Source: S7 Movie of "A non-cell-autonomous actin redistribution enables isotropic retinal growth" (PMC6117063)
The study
The authors follow cell and tissue shape in the zebrafish retinal neuroepithelium, a cup-shaped pseudostratified epithelium around the lens, as it grows. Each cell spans the tissue from the outer (apical) surface to the inner (basal) surface facing the lens. They ask how cell shape, proliferation and the cytoskeleton relate to tissue shape.

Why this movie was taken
To follow filamentous actin live in the whole tissue. The embryo carries Tg(actb1::GFP-UtrophinCH), which labels F-actin; no mutation or drug treatment is stated. There is one panel. Signal is shown as a heatmap, apparently dark blue for low and yellow to red for high. The clock (h:min) runs from 00:00 to 14:00, printed as 34.0 to 48.0 h post fertilization (hpf), so about 10 min per frame (inferred). Probably light sheet imaging. Scale bar 50 µm. Black margins in later frames are probably from drift correction.

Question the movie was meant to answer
Where is F-actin along the height of the retinal cells during this period, does its distribution change, and how do different regions of the tissue compare?

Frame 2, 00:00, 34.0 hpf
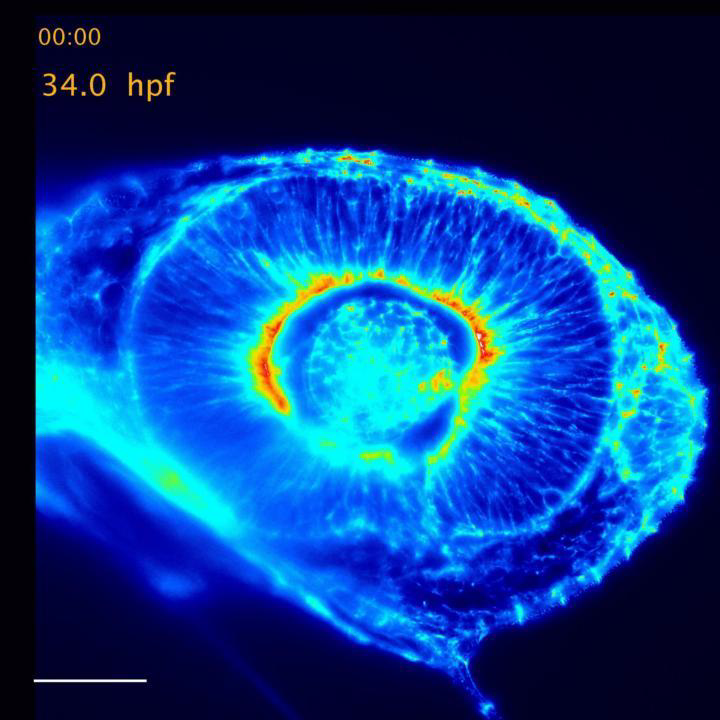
The zebrafish retinal neuroepithelium is a cup of elongated progenitors wrapped around the lens, each spanning from an outer apical surface to a basal surface resting on the basal lamina. Nuclei occupy different heights and, as known from other work, move to the apical side to divide. Because every nucleus needs room, a proliferating tissue must add area, thicken, or both, and cortical actin could influence which by setting how stiff or contractile each part of the cell is. Utrophin-CH binds F-actin without reporting myosin activity, so this movie tests where filaments accumulate, not tension directly.

At 34 hpf, actin is strongly biased toward the basal side. The cell ends facing the lens form the strongest band, with tapering extensions running up into the cells, probably actin along the lateral borders of their basal processes. Lateral cortices continue as thin radial lines, weak through mid-height, and the apical surface carries a thinner, dimmer belt, probably junctional. Rounded outlines against it are probably mitotic cells.

The basal band is uneven: strongest on the two flanks of the lens and broken on one side, possibly at the optic fissure, although blur there makes levels unreliable. The strong signal outside the retina belongs to skin and other surrounding tissue.

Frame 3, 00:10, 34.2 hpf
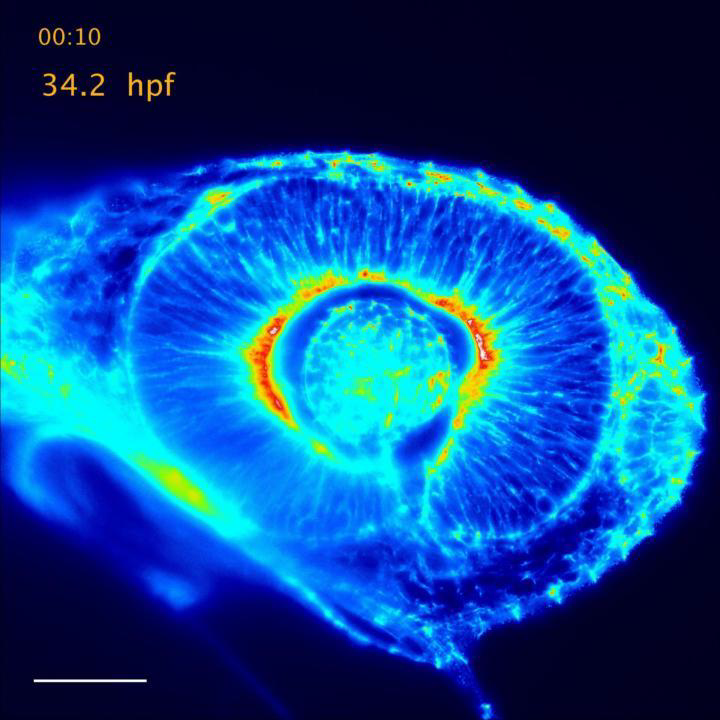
The progenitors keep the same actin polarity over these ten minutes: the basal ends facing the lens still carry far more F-actin than the mid-height cortex or the thin apical belt. Small patches of the basal band read brighter on both flanks, but the surrounding tissue also changed its appearance, so a slightly different optical section is a simpler explanation than new filament assembly. That the pattern survives this suggests that basal enrichment belongs to the cell layer rather than to one plane.

The break in the basal band is now clearer: a low-actin cleft runs from the space beside the lens outward between two retinal margins, one edged by a thin actin-rich line. This strengthens the optic fissure reading, although the cleft probably came into the section rather than opened this quickly.

Rounded cells still sit against the apical surface, consistent with apical mitosis, but no division can be followed here.

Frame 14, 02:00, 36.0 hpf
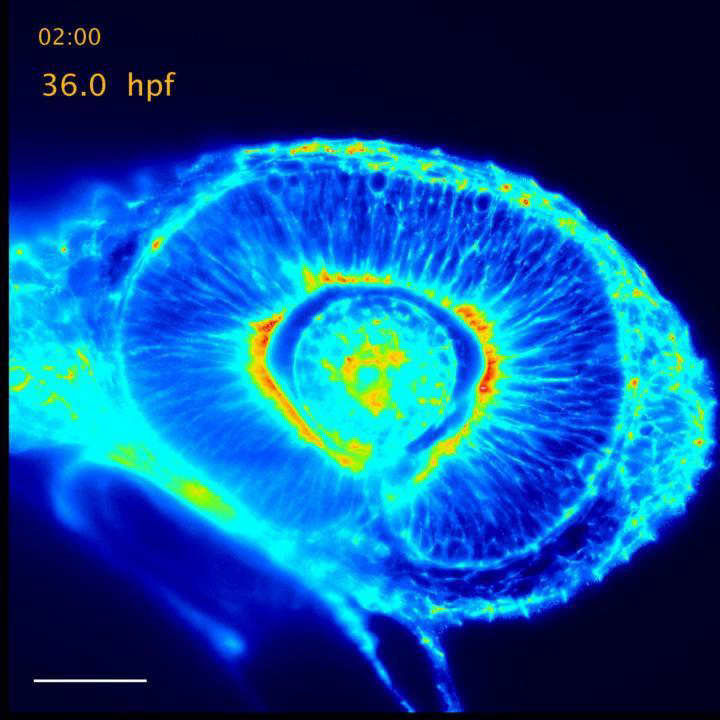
The progenitors keep F-actin concentrated at their basal ends through these two hours, while mid-height cortices stay weak and the apical belt stays modest. Along the band, though, the distribution changes: the weak stretch on the body side of the cleft fills in gradually, so actin-rich basal ends now line both sides almost to the cleft, while the band thins or breaks in places above the lens. Local actin recruitment could do this, but so could a drifting section, since the lens profile also widens and its interior brightens; fibre-cell growth may contribute to those lens changes.

The cleft stays open until about 01:20. At 01:30 a small actin-rich spot sits in its throat, and from then on the channel is filled with signal. Cells entering through the fissure would look like this: in other work hyaloid vessels and microglial precursors pass into the eye here at this age (PMC8651297). A section shift that brings the margins closer is the alternative; fusion is not shown.

The retina's profile is a few percent larger and its wall slightly thicker, compatible with proliferative growth. Clear rounded cells lie at the apical surface, probably in mitosis, so division appears to continue without apical actin overtaking the basal pool.

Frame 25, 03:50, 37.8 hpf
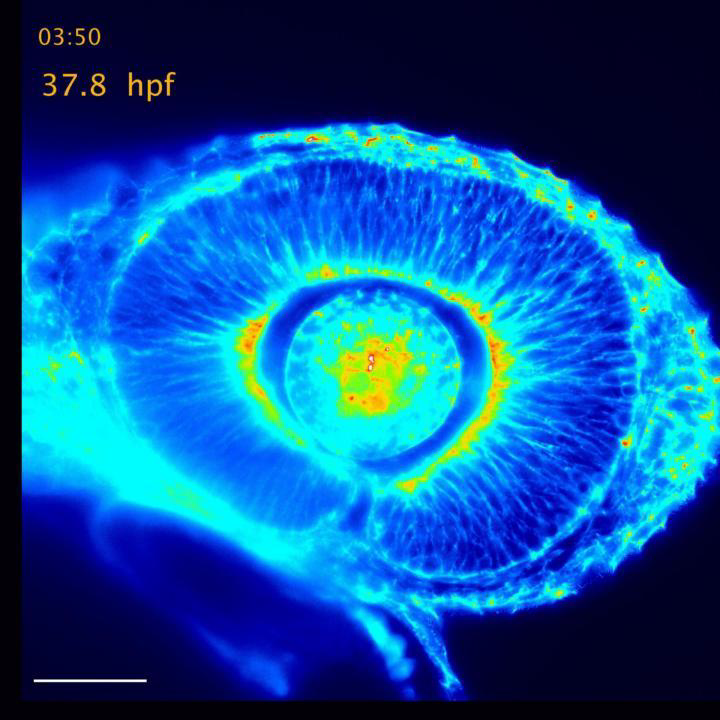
The progenitors keep their basal actin bias, but the basal pool becomes less uniform and, overall, less intense. The peaks beside the lens drop, the band on the body side of the cleft thins and shortens, and the band above the lens weakens after about 02:50; the opposite flank stays thick and continuous toward the cleft. Basal filaments may be disassembling locally, but a shifting section or deeper, blurrier tissue could also lower the signal. Neither the apical belt nor the mid-height cortex gains enough to suggest a transfer of actin.

The retinal profile is about 5% wider while wall thickness changes little, so growth here reads mainly as added extent. The lens is also larger and rounder with a more actin-rich core, possibly from fibre-cell growth, and a low-actin space now separates it from the retina almost all round.

The cleft reopens from about 02:40 and persists, so its earlier narrowing was not closure, and the earlier filling of the adjacent band has partly reversed.

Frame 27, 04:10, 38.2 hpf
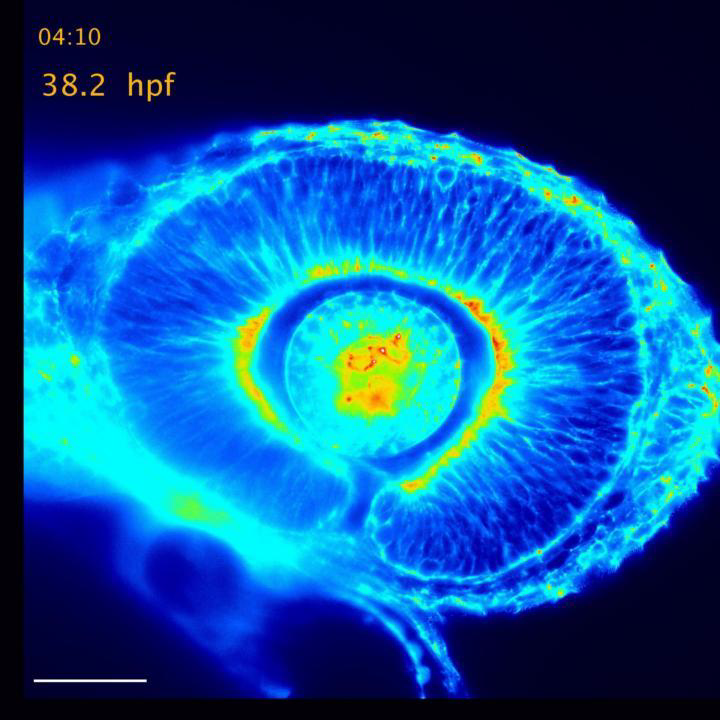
The progenitors keep their basal actin bias, and these twenty minutes show no sustained redistribution. The band beyond the lens from the body stays thick, and the band above the lens regains some signal in short streaks. That small rebound argues against steady basal disassembly there; the earlier dimming may partly have been section drift.

Division probably continues at the apical surface: above the lens, a clear, round cell with a complete actin outline now sits against the apical belt, where none was evident ten minutes before. Mitotic rounding, with a reinforced actin cortex, fits this speed, but the cell could have moved into the section, and no daughters are seen.

At the cleft, the margin away from the body is now a smooth, actin-edged curve that turns from the outer surface toward the lens, as expected for an unfused optic fissure lip. The cleft also opens more clearly into the space around the lens.

The largest change, a rounded dim structure below the eye, lies outside the retina; it may be the heart.

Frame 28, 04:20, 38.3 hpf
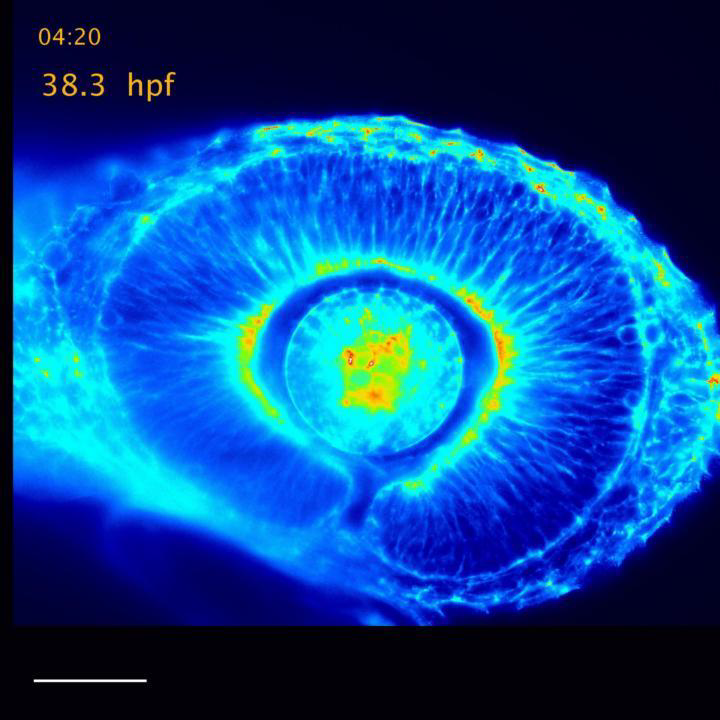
The progenitors keep their basal F-actin bias, and most of what differs after these ten minutes probably comes from the embryo moving rather than from cells remodelling. The black margin below the eye widens abruptly, equivalent to roughly 30 µm of drift correction, while the skin texture, the lens core and the apical cells all change together, as a new optical section would produce. The basal band is weaker beside the cleft on both sides, but this cannot be read as filament disassembly. Its persistence along both flanks again shows that basal enrichment is not confined to one plane.

The round cell above the lens is no longer evident, and no daughters replace it, so its division remains unproven. Several clear, round cells now line the apical region farthest from the body. Two lie side by side across the apical belt, so they need not be sisters; the outer one may not be retinal.

The cleft stays open, with both lips still separate. The possible heart has left the view, so its identity remains untested.

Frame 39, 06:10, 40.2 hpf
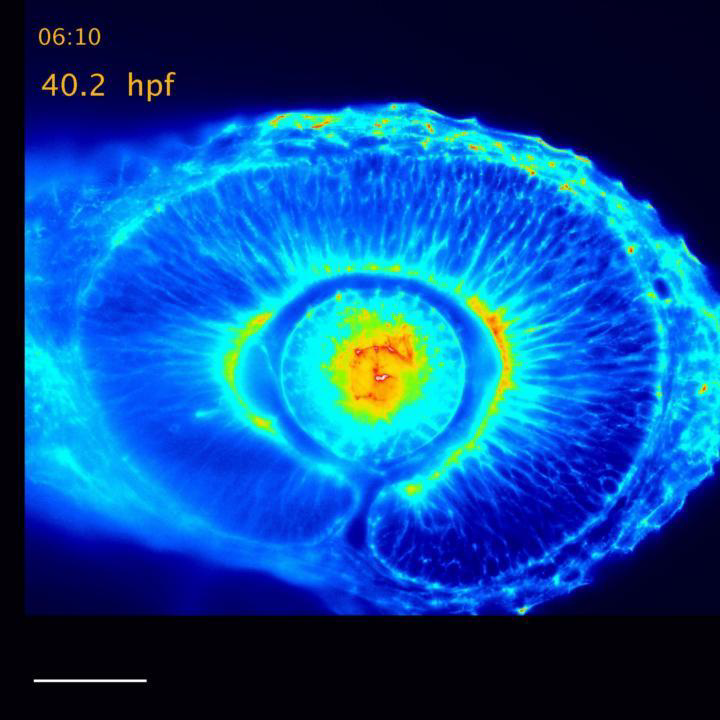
The progenitors keep their basal F-actin bias while the retina grows. Its profile widens by about 7% along the long axis, and the wall farthest from the body thickens by roughly a tenth, whereas the wall above the lens hardly thickens. Added cells would produce this, but section drift could contribute. At least one clear round cell at the apical surface suggests that division continues.

The basal band weakens above the lens and thins on the body side, while the opposite flank stays strong. Neither the apical belt nor mid-height cortex gains in step. Between the body-side band and the lens, the space widens and a thin actin strand appears, possibly an early hyaloid vessel or migrating cell. Late in the interval, a small actin-rich spot becomes a short streak inside the body-side wall; a differentiating neuron, dying cell or phagocyte are all possible.

The lens widens slightly and its actin-rich core expands steadily, as fibre-cell growth would predict. Both fissure lips are now rounded and actin-edged, close together but unfused.

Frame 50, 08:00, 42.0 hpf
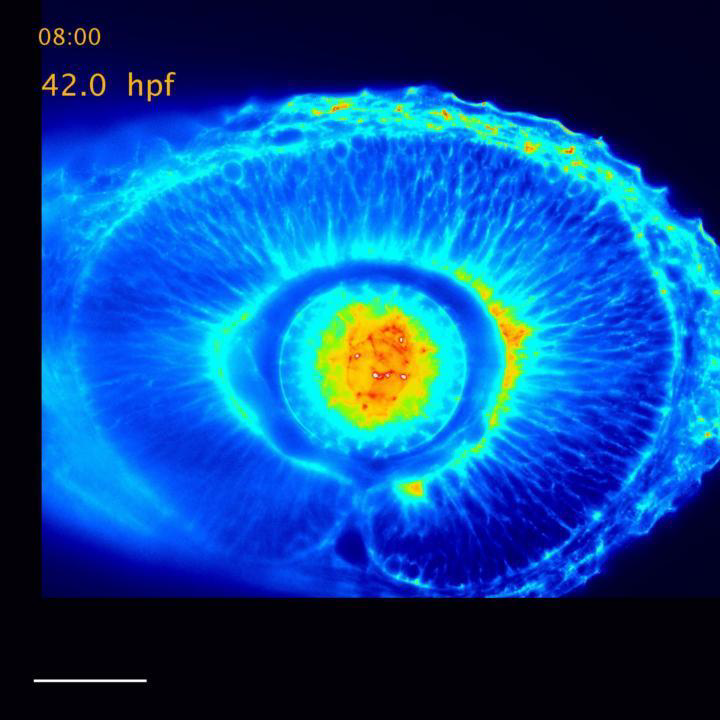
The optic fissure margins come together in this interval. At the start an open channel linked the space around the lens to the outside. From about 07:10 the lips meet on the lens side, leaving only a small triangular gap toward the outer surface, and this arrangement persists, so it is probably real apposition. Actin-rich borders still separate the lips, so they have not visibly fused. The timing fits other zebrafish work, where the lips finish apposing between 36 and 44 hpf (PMC7311462).

The progenitors keep their basal F-actin bias, but less evenly. The band above the lens fades gradually, while the body-side band stays strong until about 07:40 and then drops, late enough that a section shift remains possible. The opposite flank stays strong, with a separate actin-rich patch persisting at its fissure lip. The apical belt shows no matching gain.

The wall above the lens thickens by roughly a tenth and the profile widens a few percent, while the lens barely widens. Several clear round cells lie along the apical surface, so proliferation probably continues. Passing cells also visit the wall: the body-side streak has gone, and at 07:30 a small outlined body lies in the basal third of the opposite flank, gone ten minutes later. It is far from the apical division zone and may be an early microglial precursor; in other work these begin entering the retina at about 42 hpf (PMC8651297).

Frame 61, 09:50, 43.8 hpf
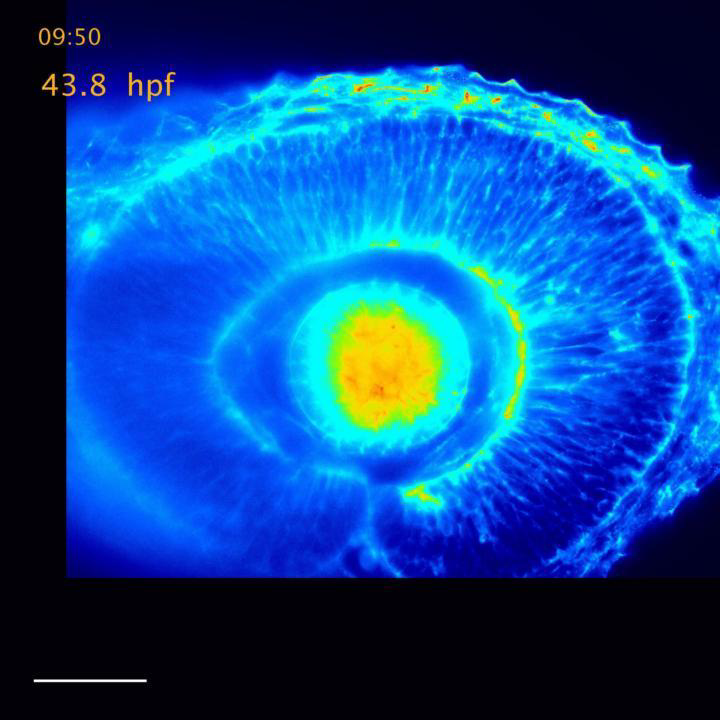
The basal F-actin pool shrinks in depth as well as strength, while the progenitors keep their polarity. On the flank away from the body, the thick band with tapering extensions up the cells becomes mostly a thin line at the basal ends, and from about 09:00 the lateral borders in the basal third of these cells begin to dim too. Beside the fissure, lateral signal falls gradually throughout the interval. The apical belt there stays sharp, so blur explains this poorly; actin may be leaving the lateral cortex of the basal processes. The body-side band also fades, but its cells blur, so deeper imaging could explain that loss. Above the lens, thin bright streaks return. The apical belt shows no matching gain.

Compact actin-rich bodies appear within the wall, first near the basal surface at about 08:40, then at several heights by about 09:30, and most are gone at 09:50. This rapid turnover suits motile cells crossing the section, though dying cells are possible. Microglial precursors are the likeliest: in other work they leave the space around the lens and spread into the retina after 42 hpf, the age reached here (PMC8651297).

The fissure lips now share an actin-rich seam, with rounded profiles occupying the outer gap; apposition persists, without proof of fusion. The space around the lens widens while lens size and the wall above it barely change.

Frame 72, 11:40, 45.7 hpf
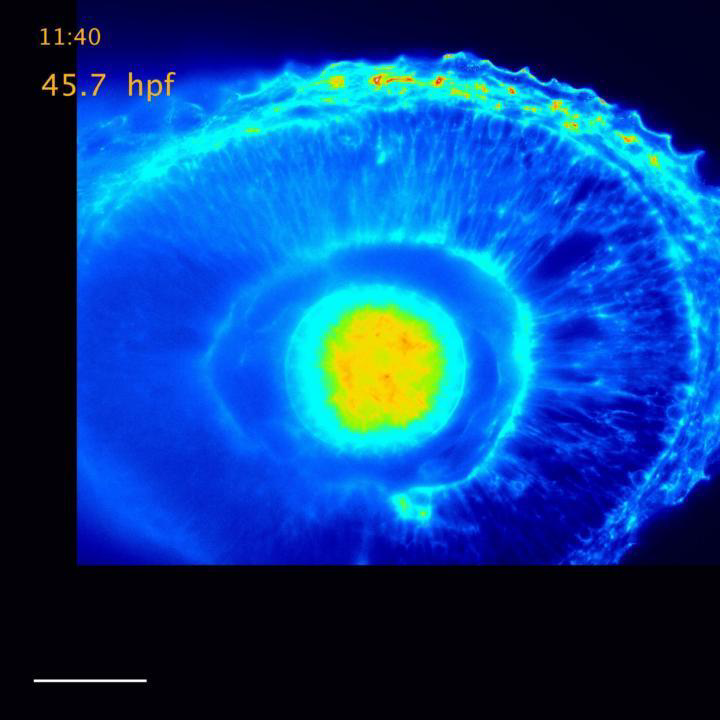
The progenitors lose F-actin from their lateral borders as well as from their basal ends, and this is the steepest change so far. On the flank away from the body, the bright basal stretches break up and are gone by about 11:20, leaving a broader, moderate band, and the signal along the cell sides in the basal third drops by nearly a fifth on the display scale. Mid-height dims less. Beside the fissure the lateral borders fade at all heights while the apical belt stays equally sharp and the skin keeps its brightness, so bleaching or blur is a poor explanation there. The apical belt gains nothing, which favours net loss over transfer toward the apical side. Above the lens the streaks fade and cell outlines lose contrast, but haze increases there, so that part is less certain.

From about 11:00, low-actin patches open between the radial cortices at mid-height on the far flank, and the cell outlines become less regular. Cells there may be reorganising as neurons differentiate, but shadowing or tissue curvature could look similar. An outlined rounded body at 10:10 is gone by 10:30, again suiting a transient cell.

The fissure seam fades, most clearly on the lens side, as expected if fusion were starting there; blur and cropping of the outer gap prevent confirmation. Wall thickness and lens width barely change, so the actin loss is not accompanied by further thickening.

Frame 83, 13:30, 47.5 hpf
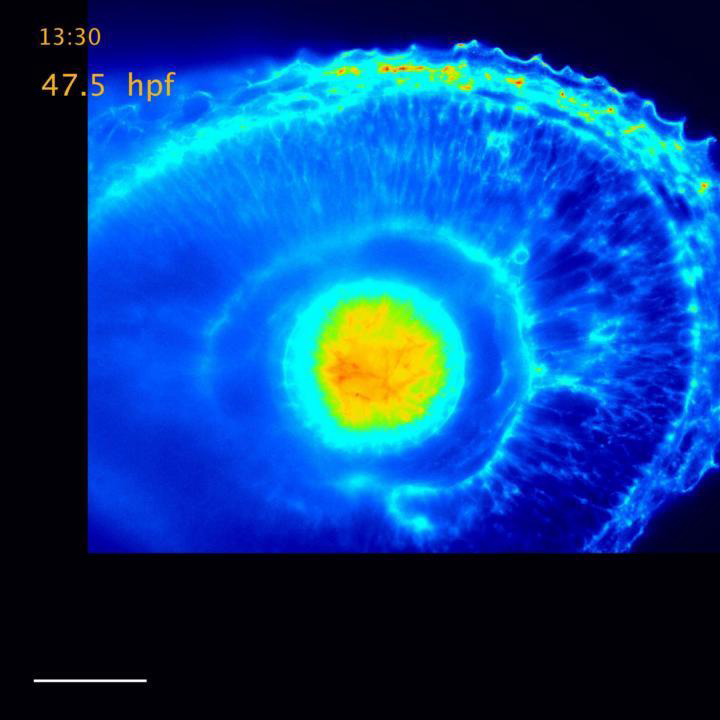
The retina keeps its basal F-actin bias, and the decline slows: on the flank away from the body the moderate band thins only slightly into a finer, patchier line, while the dimmed lateral borders hold roughly their new level. The basal line above the lens brightens briefly around 13:10 before dimming, and the body-side line blurs progressively, probably partly through imaging depth. The apical belt gains only scattered points, so actin is not visibly transferred there.

Low-actin patches persist among irregular cell outlines on the far flank, supporting local reorganisation, perhaps early neuronal differentiation. Some actin-rich bodies still come and go, as migrating microglial precursors would: an outlined oval at 12:20 and a star-shaped outline at 13:10 are both brief. A diffuse patch below mid-height behaves differently, staying near one place from about 12:50, and by 13:30 a branched strand runs inward from the basal surface. Neurites of the first neurons are possible for these.

No seam between the fissure lips can be followed after about 12:00, as fusion would produce, although blur and cropping could also hide it. The actin-rich patch at the far lip reshapes into a hook around a low-actin recess. The hook is not the border between the lips, so it says little about fusion. Wall thickness and lens size barely change.

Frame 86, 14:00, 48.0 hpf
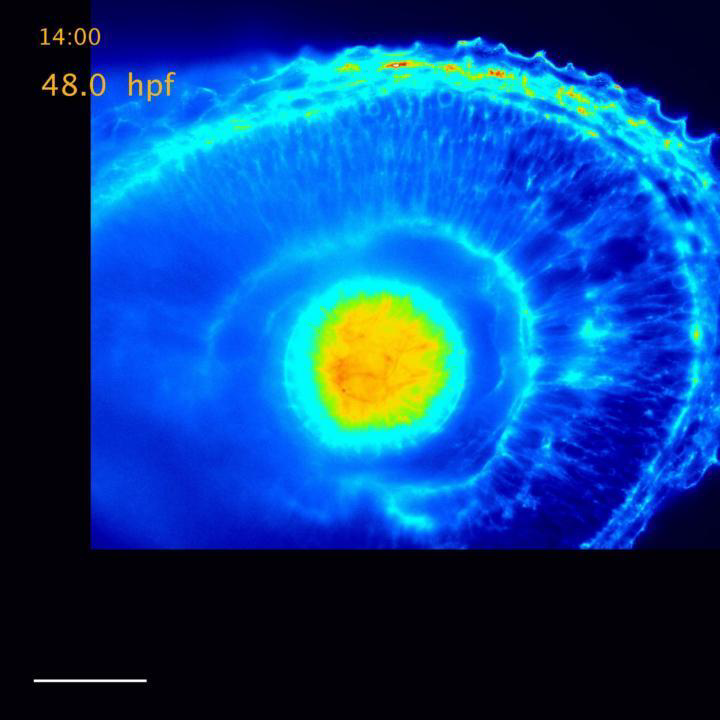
The retina ends the movie with its basal F-actin bias intact but far weaker than at 34 hpf, when basal processes carried a thick band. On the flank away from the body, basal ends now form a fine line with short tapering foci, and the lateral borders in the basal third remain about a third dimmer than at the start on the display scale. Neither apical belt nor wall thickness changes appreciably in this half hour.

Two actin-rich structures between the basal surface and mid-height of that flank stay near the same places while changing shape: the branched strand becomes a compact patch, and the outlined patch beside it, already there since about 12:50, becomes bright spots. A finely branched patch also persists nearer the fissure. Persistence for an hour or more suits growing neurites of an early plexiform layer better than cells crossing the section. The two may coincide: in other work microglial precursors gather at the emerging inner plexiform layer at this age (PMC8651297). A basal ring-shaped body, by contrast, disappears within ten minutes, as a motile or dying cell could.

Round outlines along the apical side above the lens suggest that some progenitors are still dividing while low-actin patches persist farther round. At the fissure the actin-rich hook remains at the far lip, but no seam between the lips is visible in the field, so fusion is possible and unproven.

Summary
The retinal neuroepithelium is a cup of progenitors spanning from the apical surface to the basal surface facing the lens. Each cell needs room for its nucleus, so proliferation must enlarge the surface, lengthen the cells, or both. At 34 hpf F-actin is concentrated in the basal ends and tapers up their lateral borders; mid-height cortices and the apical belt are weaker. The basal pool declines gradually and becomes patchy, earliest above the lens. On the flank away from the body (probably nasal) the steep fall comes between about 43 and 45.5 hpf, when the lateral borders dim as well; a thin basal line survives at 48 hpf.

The wall thickens by about a quarter, from roughly 60 to 76 µm on the far flank and 45 to 56 µm above the lens, nearly all before 44 hpf. Rounded apical cells suggest continuing division. Optic fissure lips meet around 41–42 hpf, and their seam is no longer traceable after 46 hpf, without proven fusion. Transient actin-rich bodies enter the wall from about 41.5 hpf; later, persistent patches and low-actin patches suggest early differentiation.

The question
The movie answers this largely. F-actin is basally biased along the cells, clearly at 00:00 and still at 06:10. The distribution then flattens: the basal band is thinner at 09:50 and weak at 14:00, and lateral signal in the basal third of the far-flank cells falls by about a third on the display scale, mostly after 09:00. The apical belt shows no matching gain, so loss of basal and lateral actin is better supported than transfer toward the apical side.

Regions differ. Beside the fissure the lateral borders fade at all heights while the apical belt stays sharp, so blur is a poor explanation, although an early step there coincides with embryo movement at 04:20. Above the lens cell outlines also lose contrast, but haze rises. The body side fades most but is too blurred late on to judge. On the far flank most thickening precedes the steep actin loss, so the loss cannot have started that thickening. One untreated embryo with a drifting section cannot show cause, and the reporter does not measure contractility.

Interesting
1. Two kinds of actin-rich structure appear in the wall. Brief bodies (07:30, 09:30) fit microglial precursors, which enter the retina after 42 hpf (PMC8651297). Patches that stay put from about 12:50 to 14:00 could be neurites of an early plexiform layer, where those cells also gather. Confidence is moderate for the first, low for the second. Imaging mpeg1 with atoh7 or ptf1a reporters would separate them.

2. The far fissure lip keeps a strong basal actin patch (09:50) that reshapes into a hook (14:00). Actin might stabilise the lip; F-actin is known to accumulate in the fissure before its basement membrane is lost (PMC7311462). Axons gathering to leave through the fissure are another guess, since neurogenesis starts ventronasally (PMC8651297). I am fairly sure of the patch, unsure of its role. Laminin staining, an axon marker and fissure-restricted actin perturbation, imaged in three dimensions, would test it.

3. The lens core becomes richer in F-actin and this region expands, while lens width changes little after 03:50. Fibre cells may be elongating and packing their membranes more tightly, though section depth or reporter accumulation could contribute. Confidence is moderate. Phalloidin staining, a membrane marker and full volumes would distinguish these.

